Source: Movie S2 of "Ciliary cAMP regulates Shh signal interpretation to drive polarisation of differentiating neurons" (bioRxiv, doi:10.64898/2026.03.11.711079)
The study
The authors use long-term live imaging of chick embryo neural tube slices to study newborn neurons, testing how proteins of the primary cilium that modulate Shh signalling (Smo and GPR161) relate to ciliary cAMP, Gli activity, actin and cell shape.

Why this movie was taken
It is the control for an RNAi knockdown of GPR161. Chick neural tube was electroporated in ovo with a short-hairpin construct against firefly luciferase, which is not a chick gene; Neurogenin-2 was used to promote neuronal differentiation. Trunk slices were cultured in collagen and imaged on a widefield microscope (40x). Single panel: magenta is RFP from the RNAi construct, marking transfected cells; green is GFP-GPI, marking cell membranes. The methods give 10 min between exposures for movies without F-actin labelling. The printed clock runs from 0:00 to 4:30, read here as hours:minutes (the unit is not printed). No scale bar is visible in the frames supplied.

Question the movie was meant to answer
How do the shape, position and processes of a differentiating neuron carrying the control construct change over time?

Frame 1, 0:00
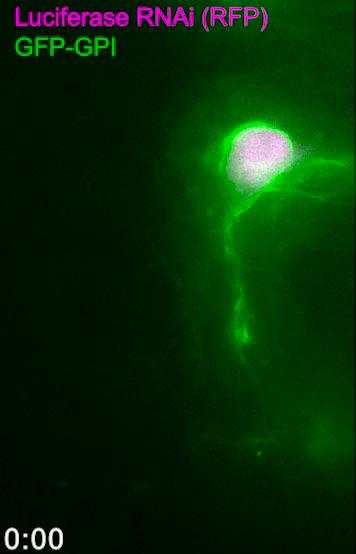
This newborn spinal neuron has probably already settled at the lateral margin of the neural tube and begun building processes. Its RFP-filled soma is compact and rounded, with a denser oval that is probably the nucleus. GFP-GPI, anchored in the outer leaflet of the plasma membrane, outlines the soma and a long process that leaves its tapered pole, widens partway into a ragged swelling about three soma diameters from the soma and continues as a faint thread. The swelling could be a growth cone, a varicosity or overlapping membrane. Thinner fibres reach the opposite flank of the soma, but in widefield I cannot tell whether they all belong to this cell.

In other work on chick neural tube, differentiating neurons move their cell bodies basally, shed their apical tip by abscission, retract the apical process while rebuilding a primary cilium, and then extend an axon (PMC7252506). In canonical signalling, ciliary GPR161 represses the Hedgehog pathway through cAMP and promotes Gli repressor formation; Shh drives GPR161 out and Smo in. In newborn neurons, however, both GPR161 and Smo enter the rebuilt cilium, consistent with a switch to Gli-independent Shh signalling (PMC7252506). The study asks whether this balance also shapes actin and cell form.

Here the hairpin targets luciferase, so GPR161 should be intact, and the cell sets the baseline under electroporation and Neurogenin-2. Cilium, cAMP and actin are unlabelled, so only their consequences for shape can be read.

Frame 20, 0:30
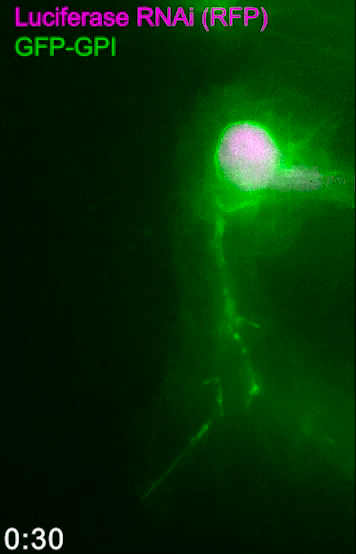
The neuron remodels at both ends within half an hour. Its soma becomes rounder as the tapered pole facing the descending process is drawn in, leaving a thin bent membrane bridge by 0:30. Meanwhile its RFP-filled cytoplasm extends as a broad process from the flank facing into the tissue, which settles the earlier doubt: at least one process there belongs to this cell. Actomyosin tension around the soma, with microtubule-based widening of the process, could move cytoplasm this way, although a shift in focus may exaggerate it.

Along the descending process, the ragged swelling gives way to a longer beaded stretch, most of it gained between 0:10 and 0:20, and short side twigs appear. The swelling was therefore probably a motile growth region, and the twigs resemble filopodia. However, a faint thread already lay ahead, so some of the gain may be existing membrane coming into focus. The new oblique fibre beyond has no clear link to this cell.

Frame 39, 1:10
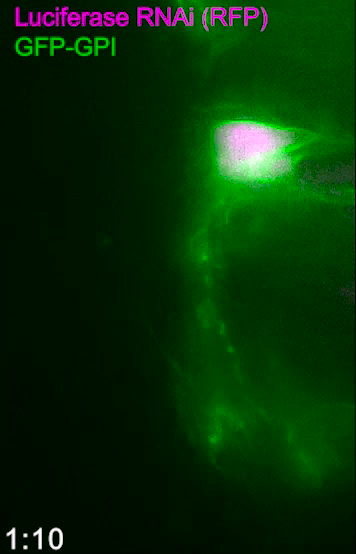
The neuron gives up its rounded form and polarises toward the tissue interior. Between 0:40 and 1:00 the broad RFP-filled process, perhaps the remains of its apical process, shortens into an oval lobe beside the soma. By 1:00 the soma has also drawn out a taper in line with a membrane fibre, and by 1:10 soma and lobe form one blocky body with two short inward points. Contractile cortex probably pulls cytoplasm back while adhesion along the fibres stretches the other flank.

My earlier claim that this process settled ownership was too firm: the lobe differs in RFP-to-GFP balance and is bordered by strong membrane signal at 1:00, so it could be a second transfected cell sliding alongside.

The descending process is rearranged. Its side twigs are gone by 0:40, as expected for short-lived filopodia. At 0:50 the beads run on through a hazy fan and a fine thread to a bright tip about two soma diameters beyond the last bead. That is too far for ten minutes of growth, so the thread probably existed already out of focus, or is another axon. By 1:00 the tip is lost, and membrane gathers in clusters nearer the margin, from which long single filopodia come and go. By 1:10 a cluster lies about five soma diameters from the soma. This fits elongation of the process, but changing focus and a possible second strand keep it unproven.

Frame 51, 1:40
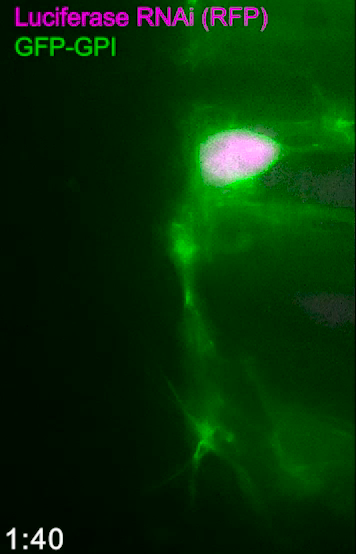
The neuron consolidates into one polarised body, then partly relaxes. The blocky soma and lobe draw into a broad membrane cone pointing inward at 1:20 and a smooth spindle by 1:30. By 1:40 the soma has shortened to an oval, still trailing a thin membrane thread toward a spiky, GFP-GPI-rich tuft deeper in the tissue. Probably the cytoplasm follows an adherent inner process, then cortical tension pulls it back while the membrane tether holds. The loss of any boundary favours a lobe of this neuron over the second cell I proposed, though overlap could still hide one.

Far along the descending path, the faint clusters resolve by 1:20 into a star whose fine spikes already exceed a soma diameter, some pointing back toward the soma. The spikes are rearranged at each exposure, and by 1:40 fewer, clearer ones converge on a brighter hub. This resembles a growth cone probing with actin-based filopodia, but its centre barely advances, so it is exploring or pausing. At 1:20 and 1:30 a short row of beads runs beside the star toward the deeper tissue; it may be another arm of the same growth cone or a second process. The path nearer the soma looks more continuous by 1:40, making earlier breakage unlikely. Its link to the star remains faint, so the star could belong to another cell.

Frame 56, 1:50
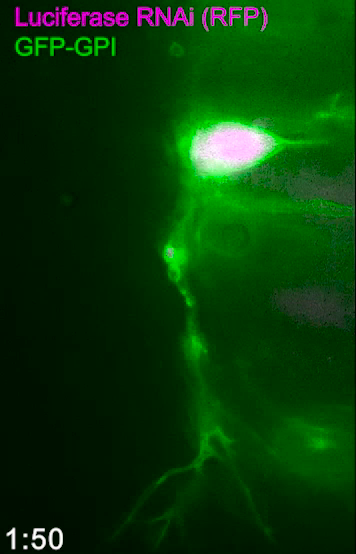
The descending process now spreads its far end into long, forked arms, while the soma sharpens into a teardrop. The star's centre stays almost in place, but its arms reach farther, the longest now exceeding a soma length, and the backward-pointing spike is gone. Filopodia have probably lengthened, with some perhaps thickening into branches as microtubules enter, although sharper focus could reveal arms already there.

The membrane path from near the soma to the star is now almost continuous, and a speck of RFP appears in its upper swelling. This strengthens the case that the beaded process belongs to this neuron, with cytoplasm held in the swelling, but overlap or a neighbour's fragment remains possible.

At the opposite pole, a straight, membrane-rich process leaves the tapered soma, consistent with tension along an adherent fibre. It fades before the deeper tuft, now reduced to a thin forked strand, so my earlier suggestion of a tether to that tuft is less secure.

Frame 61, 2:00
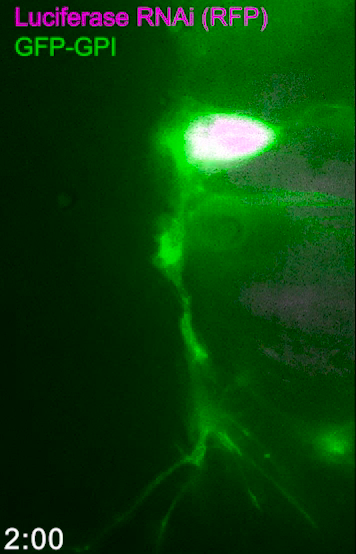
The neuron now joins its soma more clearly to the descending process, while its inner process withdraws or leaves focus. Membrane gathers in a wedge at the soma's outer pole and runs as an almost unbroken strand to the upper swelling, strengthening the case that this process, possibly the axon, belongs to this cell. The swelling spreads into a ragged mass and the beads below merge into a smoother, thicker segment, as if membrane were being redistributed along the shaft. The RFP speck has gone, but weak RFP is cut off in this display, so its absence does not show that the swelling has lost cytoplasm.

At the far end, the star's centre still hardly moves, but its arms splay wider, one reaching farther outward and another farther into the tissue. This fits filopodial probing without net advance.

The soma keeps its teardrop shape although the inner thread fades to a short cap. Tension from that thread is therefore probably not needed moment to moment, unless it persists out of focus.

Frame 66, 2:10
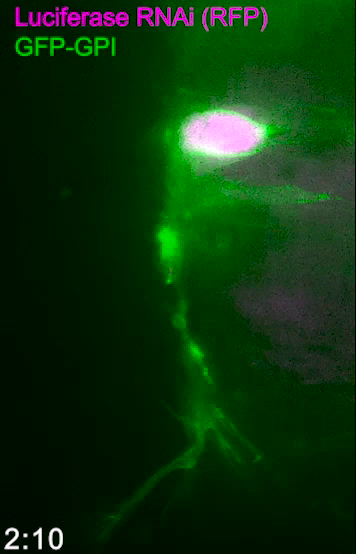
The far end of the descending process becomes less symmetrical, as if the growth cone is favouring one direction. Its arms toward the tissue interior shorten to about half their length and the middle arm fades, while the outward arm stays long and looks thicker, with a small forked tip. Actin filopodia probably withdraw on one side while membrane, and perhaps microtubules, stabilise the other; defocus of fine arms could exaggerate this. The hub still barely moves, so this is reorientation without clear advance.

Nearer the soma, the shaft returns to separate beads, so the smoothing at 2:00 was transient or focal. The outer membrane wedge fades to haze, making the soma link I called clearer then less secure. A faint RFP speck reappears below the compact swelling, modestly reviving the idea of cytoplasm there.

The soma relaxes from a teardrop into a more even oval, perhaps as cortical tension evens out, yet keeps a short, pointed membrane spike at its inner pole.

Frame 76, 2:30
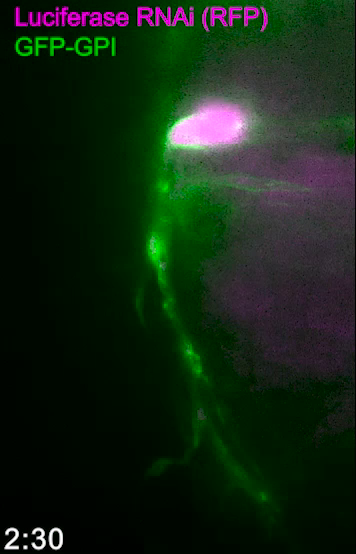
The growth cone reverses its choice: the arm heading deeper along the path thickens into the leading branch while the outward arm retracts. By 2:20 the short inner arms are replaced by one branch nearly twice as long, and by 2:30 its tip is membrane-rich. The outward arm forms a blunt end, then shrinks to about half its 2:10 length, so my suggestion that it was being stabilised was wrong. In chick commissural axons crossing the midline, growth cones often split transiently, and one branch retracts while the other grows on (PMC8248161); this looks similar. Microtubules and membrane supply probably favour one branch while actin retrograde flow withdraws the other, though focus may add to the contrast. Nearer the soma, the shaft puts out a fine outward spike at 2:20 and a short hooked one at 2:30, so it too makes brief side protrusions.

The soma also reverses its taper: the inner spike disappears, and the outer pole narrows into a membrane strand running through a small bead to the swelling. RFP specks now lie in the swelling, just below it and at the fork, strengthening the case that this process, likely the axon, belongs to this neuron. The soma's outward shift is shared by neighbouring structures, so it is mostly tissue drift rather than migration.

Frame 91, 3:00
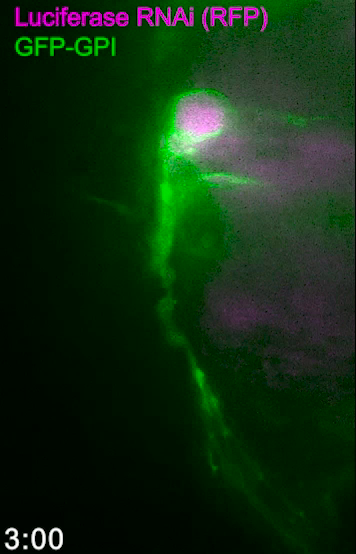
The neuron realigns its soma with the descending process, and its far tip appears to advance after the long pause. By 2:40 the outward arm I saw shrinking is reduced to a stub, while the favoured branch extends almost a soma length beyond the bead that marked its 2:30 tip, reaching the edge of view more than seven starting soma diameters from the soma. This fits microtubule and membrane supply consolidating the chosen branch, although an existing thread could have come into focus. From 2:50 two strands run in parallel beyond the fork, so this path carries either two branches or more than one axon.

The soma rounds up, and a paler, membrane-rich cone, probably an axon-hillock-like base, forms between it and the shaft. By 3:00 the two are joined by a thick, nearly continuous strand, the best evidence yet that this axon-like process belongs to the neuron, though overlap remains possible.

The upper shaft also protrudes outside the tissue margin. A thin spike about a soma length long stands there from 2:40 to 3:00, shifting in angle, and a broader veil, probably an actin-driven lamella, joins it at 2:50 and is gone by 3:00. The thickened upper shaft and kinked, thinner stretch beyond suggest membrane redistribution or uneven tension.

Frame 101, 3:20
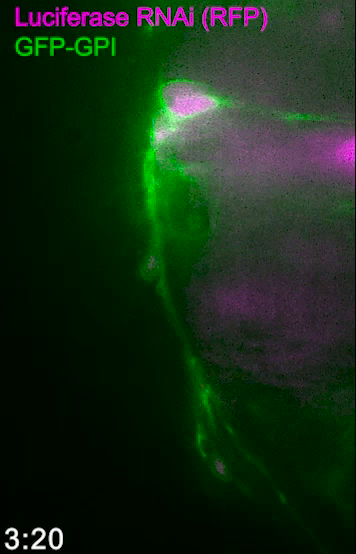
The neuron becomes bipolar again, with its soma stretched between the axon-like process and an inward-pointing one. The rounded soma turns angular by 3:10, with membrane beads off its inner flank. By 3:20 it is a teardrop whose point runs into a thin membrane thread, nearly continuous with a deeper fibre. Tension along an adherent process probably draws out the soma. Short pieces of that fibre lie on the same line at 3:00 and 3:10, so the inner process probably persisted and was only partly in focus, though regrowth is possible.

At the opposite pole, the cone narrows and contains RFP, strengthening my reading of it as a cytoplasm-filled axon base. The kinked shaft straightens by 3:10 and its thick upper part slims by 3:20, consistent with tension or membrane redistribution. The thin process outside the margin lengthens and curls at 3:10, then is not visible at 3:20, as a retracting filopodium or a change of focus would appear. RFP specks lie in a rounded side bulge and near the outward stub, perhaps trapped cytoplasm or debris. The two parallel strands beyond the fork persist, but their tips leave view, so further advance cannot be judged.

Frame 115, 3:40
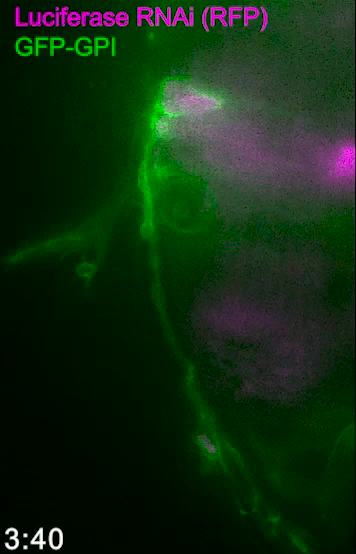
The neuron keeps its axon-like process while losing its visible inner connection. The deeper thread persists at 3:30 but fades by 3:40, yet the soma still points inward, so a process out of focus remains possible. At the other pole, the cytoplasm-filled cone becomes a small membrane-bounded compartment below the soma, and at 3:30 a second, elongated RFP-containing body lies beside the upper shaft. These could be a constricting axon base with varicosities or a neighbour in overlap, so my reading of that base is less secure.

At the far end, one strand becomes membrane-rich and reaches the edge of view. The RFP spot near the outward stub moves back toward the soma by about a soma length at 3:30, then returns about half that way by 3:40. It behaves more like a mobile, cytoplasm-filled varicosity than a steadily withdrawing retraction bulb, though focus may shift its apparent place.

Two arms now reach outside the tissue margin from the upper shaft, already one to two soma lengths long at 3:30; by 3:40 one is longer and the other ends in a ring-like bulb. They leave the shaft near where the thin process stood from 2:40 to 3:10. This favours renewed protrusion from one active site, such as filopodia or young collateral branches. They were out of sight at 3:20 and lack visible RFP, so existing processes of another cell swinging into focus remain possible.

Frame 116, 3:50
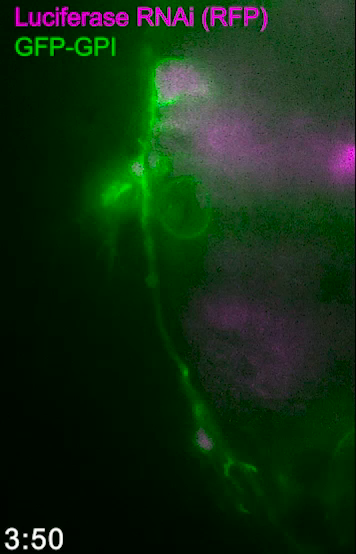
The neuron relaxes its inward point and shifts its soma along the tissue margin, away from the axon-like process. The teardrop becomes a blunt, rounder body, displaced by about a third of a soma length while the round neighbouring cell outline barely moves, so drift alone is unlikely. A thin membrane strand now spans the widened gap, as if cortical tension rounds the soma while the adherent shaft pays out or stretches.

The compartment below the soma has gone, and two small RFP-containing bodies flank the shaft farther down. The compartment may have slid along as a varicosity or split, which would weaken the constricting-base idea. However, an RFP body already lay beside this stretch at 3:30, so at least one of them need not have come from it, and they could be separate fragments.

The arms outside the margin shorten to a membrane-rich clump beside the shaft with faint fingers, consistent with rapid retraction or an equally rapid focus change.

At the far end, the favoured branch fades to a faint thread and short forked twigs stand out near the fork, so its consolidation is now less certain.

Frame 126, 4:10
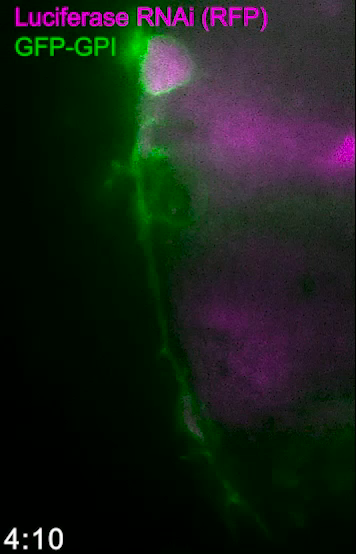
The neuron compacts its soma against the tissue margin and seems to keep a cytoplasmic link to its axon-like process. The blunt body becomes a smooth, rounded triangle with a crisp membrane rim and only a weak inward point, as expected if cortical tension outweighs pull from inside the tissue. Unlike at 3:50, the neighbouring cell and shaft shift along with it, so this movement is mostly local tissue drift.

By 4:00 a pale, RFP-tinged streak replaces the two bodies beside the upper shaft, and at 4:10 it still reaches toward the soma. Farther down, the round RFP body becomes a spindle aligned with the shaft. Both suggest cytoplasm moving inside the process, making my separate-fragments reading less likely, although overlap remains possible.

The clump outside the margin condenses at 4:00, then dwindles to a small spur, continuing the apparent retraction. At the far end, two beaded strands reach far along the path at 4:00, but at 4:10 only one main thread with a side spur is clear. Because two strands have run there since 2:50, loss of one from focus is at least as likely as pruning.

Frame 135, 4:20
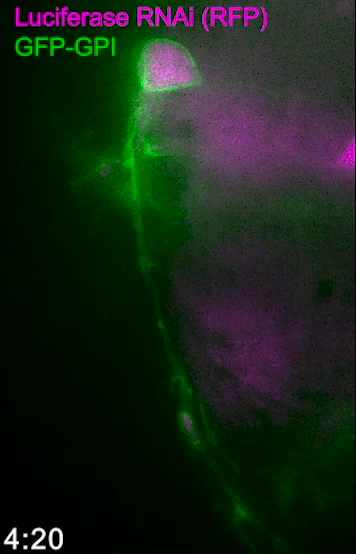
The neuron's soma flattens against its axon side while the process pulls straight beneath it. The rounded triangle becomes a dome with a flat, membrane-rich base and a sharper inner corner, while the strand from its outer corner becomes straighter and more continuous. Tension along the shaft and cortex could do both, though focus also changes here: the neighbouring cell outline blurs. The RFP-tinged streak softens into haze, so it no longer strongly supports a cytoplasmic link.

The spur outside the margin lengthens again and now holds an RFP-containing body, correcting my reading of sustained retraction and weakening the point that these arms lack RFP. It may be a side branch carrying cytoplasm, but an overlapping fragment remains possible.

Farther down, the RFP spindle tightens inside a clear membrane rim, as a varicosity would, beside a small loop and a second parallel strand. With the paired strands seen since 2:50, this keeps open the possibility that more than one process runs here. The far fork again has two branches reaching the edge of view, so no lasting pruning has occurred.

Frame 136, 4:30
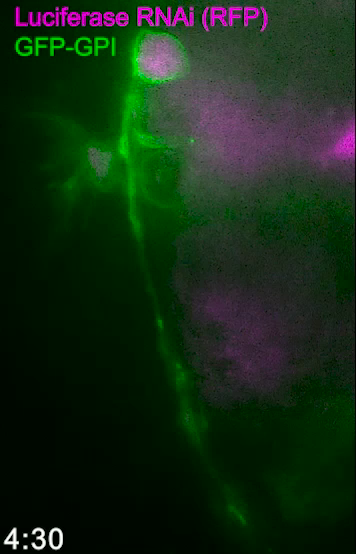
The neuron rounds up again while keeping its axon-like process. The soma's flat base and inner corner give way to a smooth oval, and membrane thickens the upper shaft into an almost continuous strand. Cortical tension probably evens out the soma as membrane is redistributed into the shaft. The soma's outward shift is shared by its neighbour and is mostly drift.

Outside the margin, the small RFP-containing body becomes a wedge about half a soma long, with faint arms fanning outward. This resembles a growth cone on a side branch, but such rapid enlargement could be a focus change, its RFP is weak, and its link to the shaft is hazy.

Farther down, the varicosity loses its visible RFP and rim, and the far fork is reduced to one short, membrane-rich tip. Defocus could explain both, so retraction is not established. Over 4.5 hours, this control neuron repeatedly switches between rounded and tapered shapes. Its soma separates from the neighbouring cell by only half to two-thirds of a soma diameter. Its axon-like process persists, its visible end moving from about three to more than seven starting soma diameters from the soma by 2:40, so it probably elongated, while side protrusions remodel within tens of minutes.

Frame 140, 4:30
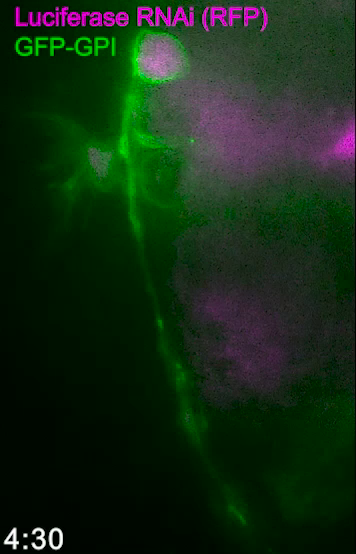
The neuron shows no change here: the clock stays at 4:30, and soma, shaft, side wedge and far tip all keep the same form, so this is the last exposure held on screen. The stillness is therefore not evidence that the neuron has paused or stabilised, and it adds no test of whether the RFP-containing wedge outside the margin is a side-branch growth cone or whether the far fork has really retracted.

The record ends with a rounded, RFP-filled soma at the tissue margin, bounded by a GFP-GPI rim and joined to a long axon-like process. What the control establishes is a baseline of reversible shape change and rapid process remodelling. Intact GPR161 signalling is presumed from the luciferase hairpin rather than seen, and one cell cannot show how variable control neurons are.

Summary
A newborn neuron shapes itself by balancing cortical tension, adhesion and cytoskeletal growth in its processes. These forces are inferred, because only cytoplasm or construct (RFP) and membrane (GFP-GPI) are labelled. This control neuron starts rounded at the tissue margin with a descending process, probably its axon (0:00). It gains a broad lobe, becomes blocky by 1:10 and a spindle at 1:30, then a teardrop with an inner process at 1:50. Meanwhile the far end of the descending process opens into a growth-cone-like star whose hub hardly moves from 1:20 to 2:10. By 2:30 one deeper branch thickens as the outward arm retracts, and by 2:40 it reaches the edge of view. From 2:50 two strands often run side by side there. At 3:00 the soma is round and broadly joined to the axon-like shaft. It turns bipolar at 3:20, blunt at 3:50, domed at 4:20 and oval at 4:30. Side protrusions outside the margin come and go from 2:40 onward. Focus shifts and drift make many fine changes uncertain.

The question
The movie answers this partly. The soma clearly alternates between rounded (0:00, 3:00, 4:30) and tapered (1:50, 3:20) forms. It also moves far across the view, but the neighbouring cell outline moves too. Measured against that outline, the net shift from 1:50 to 4:30 is only about half a soma diameter along the margin, so I see drift plus modest displacement. The axon-like process never collapses. Its visible end lies about three starting soma diameters from the soma at 0:00, about five at 1:10 and more than seven by 2:40, when it leaves view. Net elongation is therefore likely, in bouts around a one-hour pause. The true rate is uncertain, because threads may come into focus and a second strand shares the path. The inner process comes and goes. This single control cannot show GPR161's effect.

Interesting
1. The growth cone seems to choose by competition. Its hub pauses, the outward arm leads at 2:10, and then a deeper branch replaces it by 2:30. Chick commissural growth cones also split transiently and withdraw one branch (PMC8248161). Microtubules or guidance cues could stabilise the winner. Moderately sure; focus and the parallel strand confound it. Test: confocal stacks with EB3 and F-actin reporters.

2. The soma's in-focus profile does not shrink steadily. It grows until about 2:10, then falls unevenly to roughly 85% of its starting area at 4:10 and 60% at 4:30, as its displayed RFP dims. Cytoplasm may have moved into the processes, or an overlapping cell may have separated, but focus, bleaching and shape could explain it. Low confidence. Test: sparse labelling with a nuclear marker and 3D volume measurements.

3. The upper shaft is a recurrent site of protrusion: a thin spike (2:40 to 3:10), two arms (3:30 to 3:40) and an RFP-containing wedge with fine arms (4:30) all lie outside the margin there. They could be filopodia maturing into a side branch, or another cell's process. Low confidence. Test: photoconvert soma cytoplasm and see whether it reaches them, with faster 3D imaging.

